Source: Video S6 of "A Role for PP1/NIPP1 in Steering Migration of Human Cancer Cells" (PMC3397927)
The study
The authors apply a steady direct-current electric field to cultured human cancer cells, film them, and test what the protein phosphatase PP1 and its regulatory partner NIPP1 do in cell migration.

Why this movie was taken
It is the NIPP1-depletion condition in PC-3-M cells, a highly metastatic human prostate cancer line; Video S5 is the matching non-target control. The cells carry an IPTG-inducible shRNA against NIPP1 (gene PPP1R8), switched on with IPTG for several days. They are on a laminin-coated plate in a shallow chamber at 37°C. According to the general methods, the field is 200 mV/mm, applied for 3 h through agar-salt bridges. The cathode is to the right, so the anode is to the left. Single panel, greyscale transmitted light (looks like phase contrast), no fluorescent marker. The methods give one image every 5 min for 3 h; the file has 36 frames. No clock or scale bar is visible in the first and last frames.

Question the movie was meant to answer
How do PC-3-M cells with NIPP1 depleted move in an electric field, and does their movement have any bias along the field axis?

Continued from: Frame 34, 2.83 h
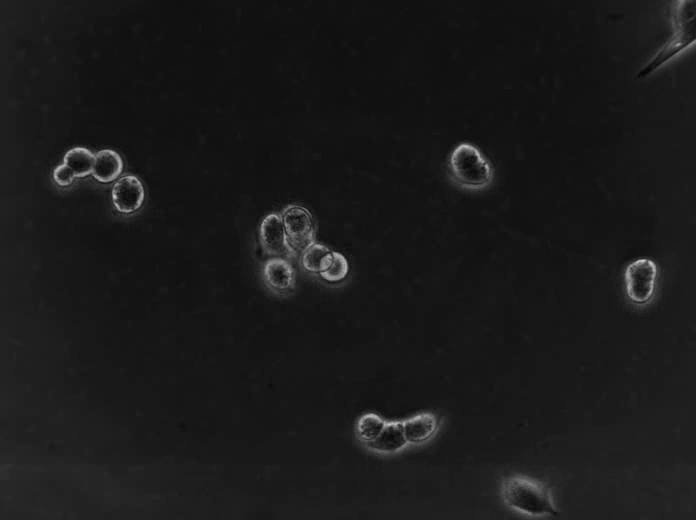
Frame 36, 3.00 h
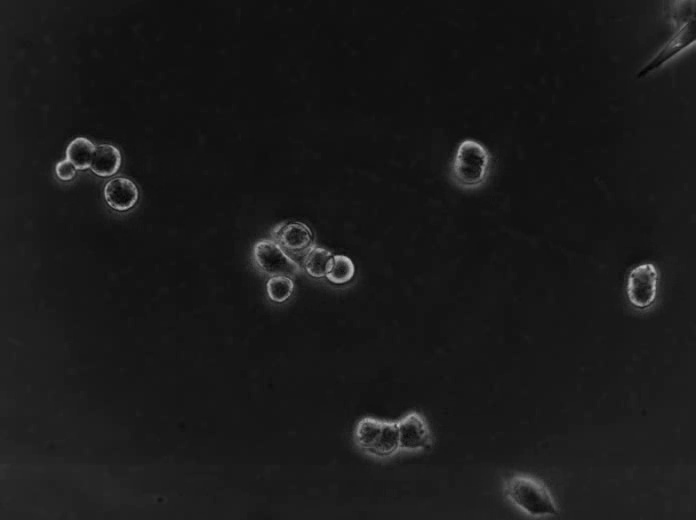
The cells end the recording as they spent most of it, gripping laminin locally without keeping a front. In the central cluster, the elongated anode-side cell moved over half a diameter across the field, wedging between its neighbours and drawing into a teardrop whose tip points toward the cathode. Its body also edged anodeward, so the tip is probably a trailing attachment or a cell-cell tether under myosin tension. The cell below shifted the same way and rounded up. The oval cell still carries its round inner outline, now within a crescent. Transmitted light cannot tell an engulfed cell from the loosely attached partner lying over it, and that partner's earlier sliding favours overlap.

The chain moved the opposite way across the field while the single cell rounded and edged anodeward, so uniform flow cannot explain both. The lower cluster's cathode-side cell withdrew its thin process and became angular, whereas the bottom cell narrowed but kept its tip.

Depleted cells still protrude and contract, but I see no common directional crawling. The recurring anodal shifts remain ambiguous, and attributing weak steering to NIPP1 loss needs cell tracks compared with the control.

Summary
These PC-3-M cells live by a balance between integrin grip on laminin and actomyosin contraction, and here contraction usually won. At 0.00 h nearly all were rounded singles or loose groups. Trial spreading began within minutes (0.09 h) and kept collapsing. By 0.51 h one trio cell had elongated, yet it rounded by 0.69 h. The strongest attachment, a spindle at 1.20 h, shortened over its lower foothold by 1.46 h while its two partners flattened. The small cell below the trio spread toward the cathode at 1.63–1.80 h, then rounded anodeward at 1.97 h. It spread again at 2.66 h and collapsed at 2.83 h. The bottom cell held its spread shape to the end, barely travelling. Groups pivoted, the trio parted and rejoined, and the central cells finished as one cluster. Loose spheres swept past too fast to be crawling, so flow or electrophoresis probably acted too. Weak grip could reflect NIPP1 loss, recent seeding or both.

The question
Largely, yes. Depleted cells protrude, contract and pivot, but rarely crawl persistently, and their net bias is anodal but not shared. The single rounded cell travelled about four diameters anodeward, moving that way in 28 of 35 intervals. The small cell below the trio moved about two diameters anodeward after 0.51 h. The anode-side chain moved about one, and the lower cluster and both cathode-side doublets moved about 0.2 or less. No tracked group made a large net cathodal move. In the non-target control (Video S5), every cell or group I followed moved anodeward, from about 1.5 to eight diameters, and more cells were already spread at the start. One large control cell advanced farthest behind a broad anode-facing lamella, as active steering would predict. Depletion therefore appears to go with weaker spreading and less shared anodal movement, though one movie each cannot exclude seeding or chamber differences. Direction depends on conditions: PC3 cells went to the cathode in another study [PMC4598171].

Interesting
1. The single cell travelled anodeward with few visible protrusions, while both doublets ended where they began. This could be blebbing or rolling motility, residual steering, or electrophoretic drift of a weakly held cell; its pauses and sideways steps argue against steady drift alone. I am confident of the travel, not the mechanism. Reversing the field, tracking inert beads and inhibiting actin or ROCK would help separate these.

2. One larger cell repeatedly shows a round body within its outline. That body lay beside it at 0.00 and 0.51 h, over it at 0.34 and 1.29–1.37 h, and largely outside it again at 1.54–1.63 h. From 1.97 h the two stayed closely overlapped, though the sphere jutted out at 2.40–2.66 h. A loosely attached partner sliding over it is the likelier reading. Late entosis, usually triggered by matrix detachment in epithelial cells [PMC5505699], is possible but low confidence. Confocal imaging with two membrane labels, compared with controls, would test it.

3. Both cathode-side doublets end with shallow or no clefts. This could mean compaction through cadherins, or daughters failing to separate; NIPP1 loss lowers proliferation in mouse embryos [PMC5645368], but nothing here shows a division defect. Low confidence, since tilt changed clefts earlier. Labelling nuclei, membranes and midbodies, plus rescue with shRNA-resistant NIPP1, would test it.

